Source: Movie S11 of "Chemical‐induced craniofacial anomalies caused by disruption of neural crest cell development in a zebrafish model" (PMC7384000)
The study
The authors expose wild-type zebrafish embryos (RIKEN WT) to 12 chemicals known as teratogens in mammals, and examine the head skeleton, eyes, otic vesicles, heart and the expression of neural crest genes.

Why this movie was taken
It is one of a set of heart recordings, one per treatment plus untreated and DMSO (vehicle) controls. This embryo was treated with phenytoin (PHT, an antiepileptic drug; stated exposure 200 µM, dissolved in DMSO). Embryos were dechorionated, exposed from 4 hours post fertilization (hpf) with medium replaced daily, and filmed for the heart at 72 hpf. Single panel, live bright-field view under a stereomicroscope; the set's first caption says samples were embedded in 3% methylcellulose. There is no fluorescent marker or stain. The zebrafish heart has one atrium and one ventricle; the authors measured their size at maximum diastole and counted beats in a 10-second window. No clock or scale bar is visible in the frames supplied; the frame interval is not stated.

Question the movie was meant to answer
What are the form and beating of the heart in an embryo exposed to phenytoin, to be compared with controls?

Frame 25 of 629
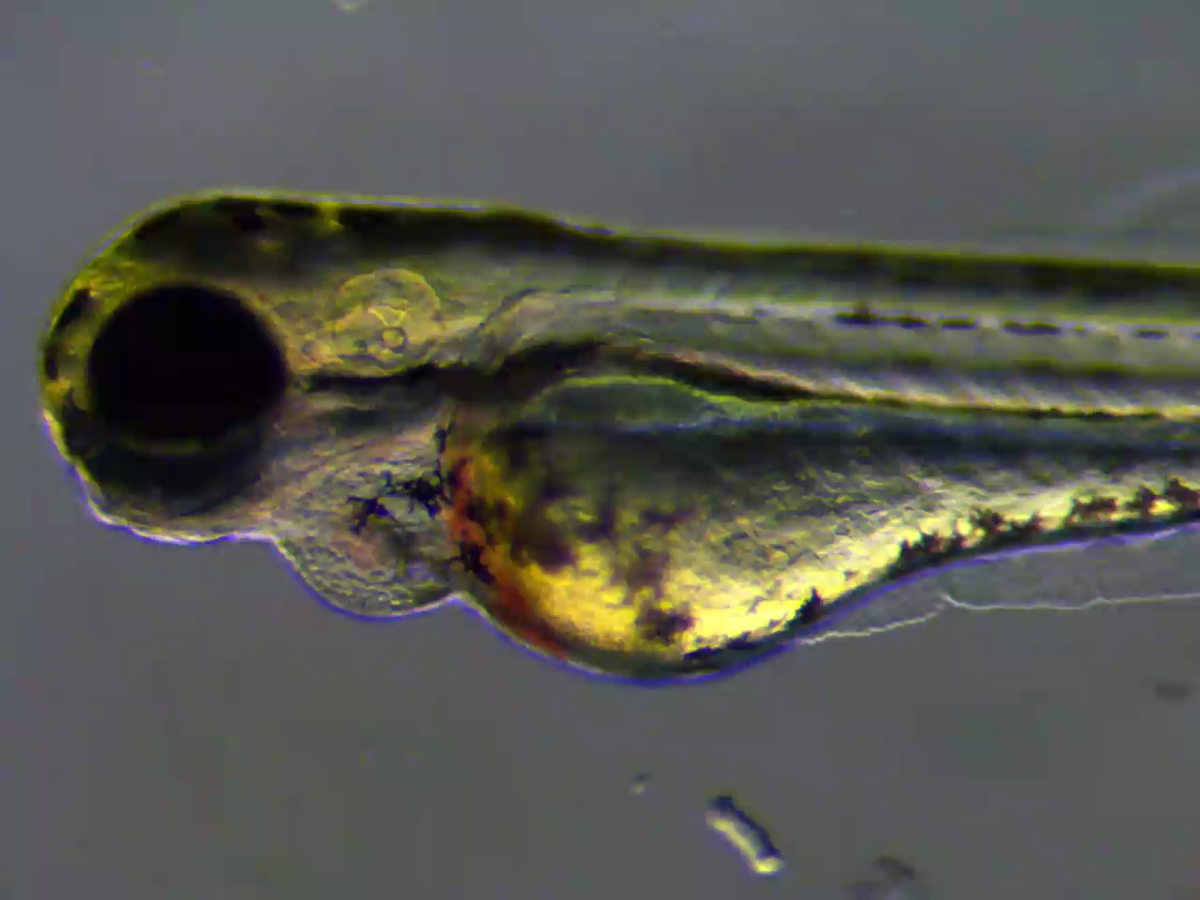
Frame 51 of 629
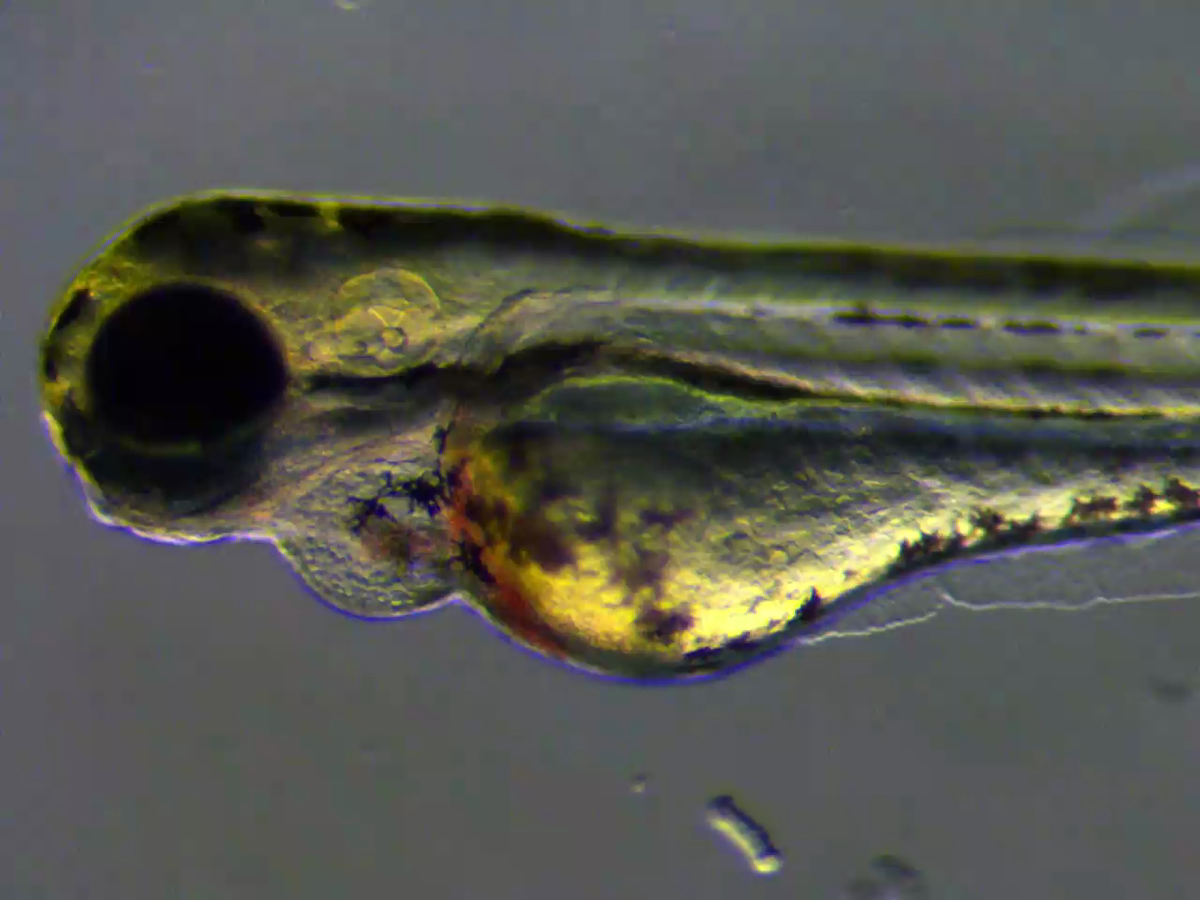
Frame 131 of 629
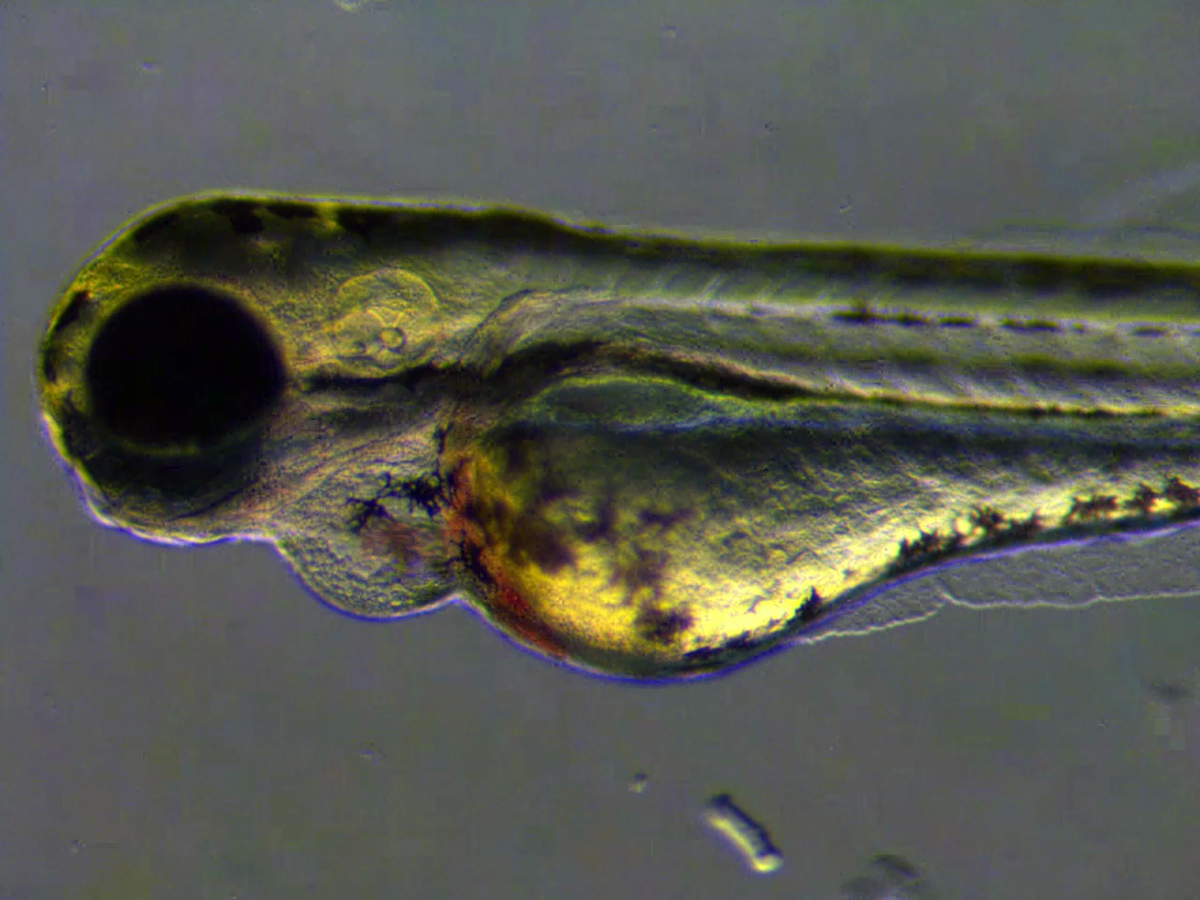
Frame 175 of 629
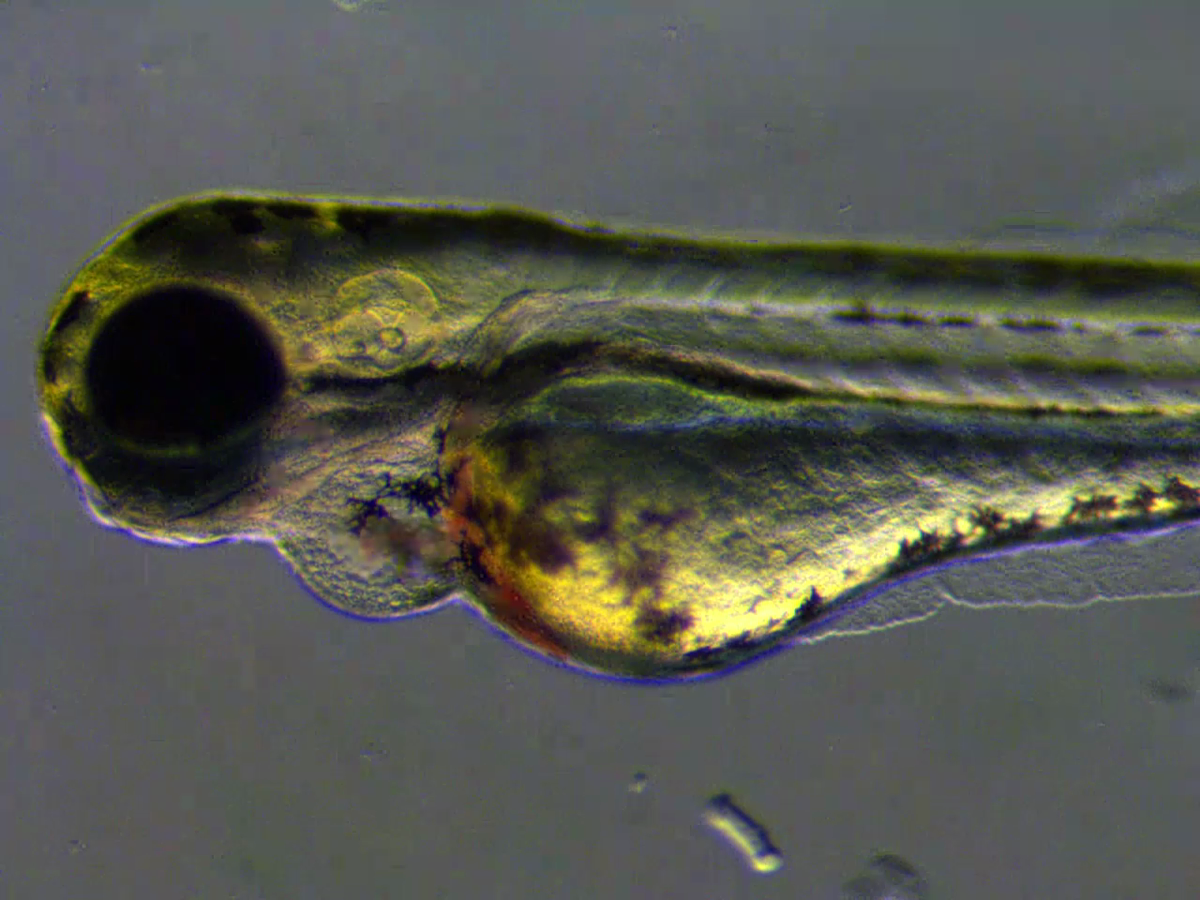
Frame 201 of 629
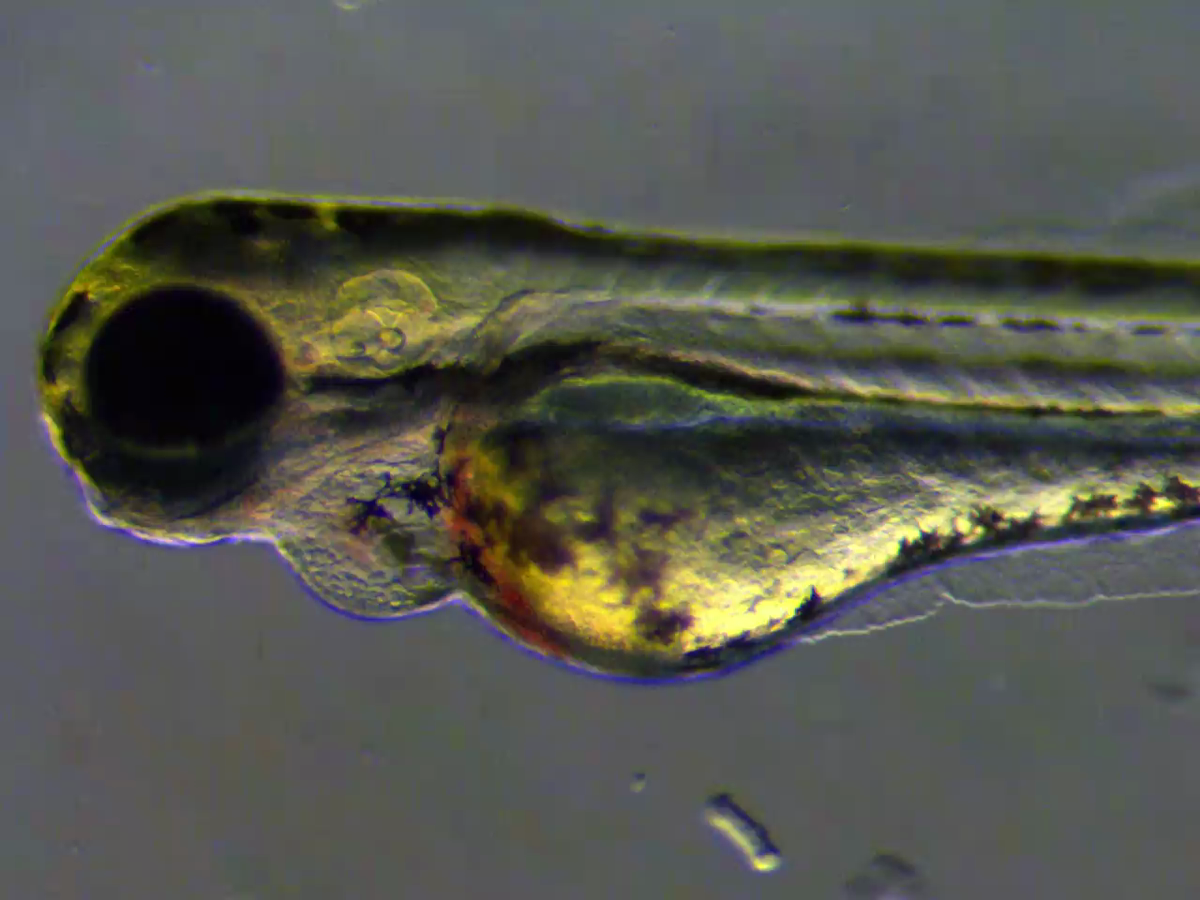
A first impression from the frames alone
The ventricle beats slowly and regularly, at about twice the control interval, without visible weakening. Seen: the notes track a repeated clearing of the haemoglobin tint about every 44 frames, with about two frames of scatter, against about 21 (DMSO) and 19 (untreated) frames in the control movies. Each emptying stays brisk and near complete. Established: phenytoin blocks voltage-gated sodium channels in mammals, and both pacemaker slowing and conduction block can lower ventricular rate. Inference: a near-doubling of the interval with preserved emptying suggests an electrical rate effect more than loss of contractile force. A fixed 2:1 atrioventricular block would also give an interval near twice control. No second rear emptying is visible mid-cycle, but melanophores hide part of the atrium. The comparison assumes equal frame rates.

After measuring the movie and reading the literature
Phenytoin embryo's heart beats at half speed
One phenytoin-treated zebrafish embryo's heart beats regularly at about half the control rate, a slowing the paper already plots, and both chambers appear to beat one-to-one.

The slow heartbeat is real, but the paper already reports it. In the phenytoin movie the heart signal repeats every 43.5-43.9 frames, against 18.6-18.7 in the untreated and 20.8 in the DMSO movie. Fourteen front-chamber fillings are spaced 42.1-44.7 frames apart, SD 1.0, without beat-to-beat alternation. Unequal frame rates are unlikely: five movies share a compression schedule, and the paper's own counts imply about 58-64 frames per second in each. Fig 8C gives about 14 beats per 10 s for phenytoin and 31 for controls, n = 5, P < .01; the text says the same.

One part of the observation needs correcting. The brown patch that clears lies mainly in the posterior chamber, which the authors outline as atrium. When it clears, the anterior chamber, their ventricle, turns pink and then empties. The first reader was largely watching the atrium.

That helps with the open question of 2:1 atrioventricular block. A posterior clearing accompanies 13 of 13 tested ventricular fillings, and a beat-like mid-cycle clearing appears in 0 of 13 cycles, over the whole heart or over the posterior pixels that clear. An injected dip of a quarter depth would have been seen in the average. Some measurements go the other way. In a smaller rear region one cycle of 13 passes the threshold at each of two lags, and two raw mid-cycle minima match the weakest beats. Frames from two suspect cycles show the patch still filled and no pink transfer forward. The 2:1 pattern tabulated for hERG blockers is therefore unlikely here. Exit block, or an atrial twitch too weak to move blood, stays possible, since melanophores hide part of the atrium.

The claim of brisk, unweakened emptying is not upheld. The ventricular fall takes 5.7 frames against 3.0-3.2, and the filled phase 9.1 against 4.8-5.6. The filled share of the cycle resembles DMSO, so this may simply go with the slower beat. Tint in compressed video cannot give ejection fraction; force is undecided.

The cause is untested. Sodium-channel block is inference; valproate also slows the heart here (36.5 frames), and several unrelated chemicals do in Fig 8C. Human reports link phenytoin to slow rhythms. A zebrafish phenytoin study gave no heart-rate result in the passages found.

Verdict: rate confirmed and already plotted; chamber misassigned; 1:1 coupling is a small, single-embryo addition.

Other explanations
1. Fixed 2:1 atrioventricular block, tabulated for hERG blockers in zebrafish (PMC7844309). For: period about twice control; two noisy mid-cycle dips in the small rear region. Against: 0 of 13 cycles with a mid-cycle clearing in the two larger measures. About 8%.
2. Pacemaker-to-atrium exit block, giving a halved rate with 1:1 coupling. Would look identical; cannot be excluded. About 10% as a separate case from pacemaker slowing.
3. Different frame rates. Against: shared compression schedule and the paper's counts. About 1%.
4. General toxicity, delay or cold as cause. For: RA, MTX, SA and VPA also slow the heart in Fig 8C and VPA does here. Against: gross form of the PHT embryo at 96 hpf is near control (Fig 1L), which is weak. Open.
5. Weaker or slower contraction as well. For: fall time and filled phase 1.6-1.9 times longer in frames. Against: filled share of the cycle is close to DMSO. Open.

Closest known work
Nearest: PMC7384000 (source, opened): same slow rate at group level; left over is only the 1:1 coupling, in one embryo.
PMC8657848 (opened): zebrafish with phenytoin up to 250 µM, 5.25-120 hpf; hatching and swim-bladder delay, less pigment, drug precipitation; no heart-rate result in the passages found.
PMC7844309 (opened): review; bradycardia and 2:1 block with hERG blockers in zebrafish larvae; no phenytoin passage found; the 2:1 pattern differs.
PMC4198018 (opened): human sinus arrest and junctional escape with oral phenytoin; slow rhythm shared, species and pattern differ.
PMC9216670 (abstract only): human junctional bradycardia with phenytoin.
PMC4335124 (abstract only): zebrafish mutant with slow pacemaker and normal atrioventricular conduction; genetic cause.

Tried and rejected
Alternans (86.9-frame peak): no more than background. Frame-rate artefact. 2:1 block: injected-dip test and per-cycle template test. Came out against me or failed: rear-only threshold crossing was unreliable (interval SD 12.7 frames); rear-only scores had 1 of 13 false or real mid-cycle events at two lags; two raw mid-cycle minima matched weak beats. One script gave no output and was rerun as a check. Searches of titles and abstracts found no other open paper on phenytoin and zebrafish heart rate.

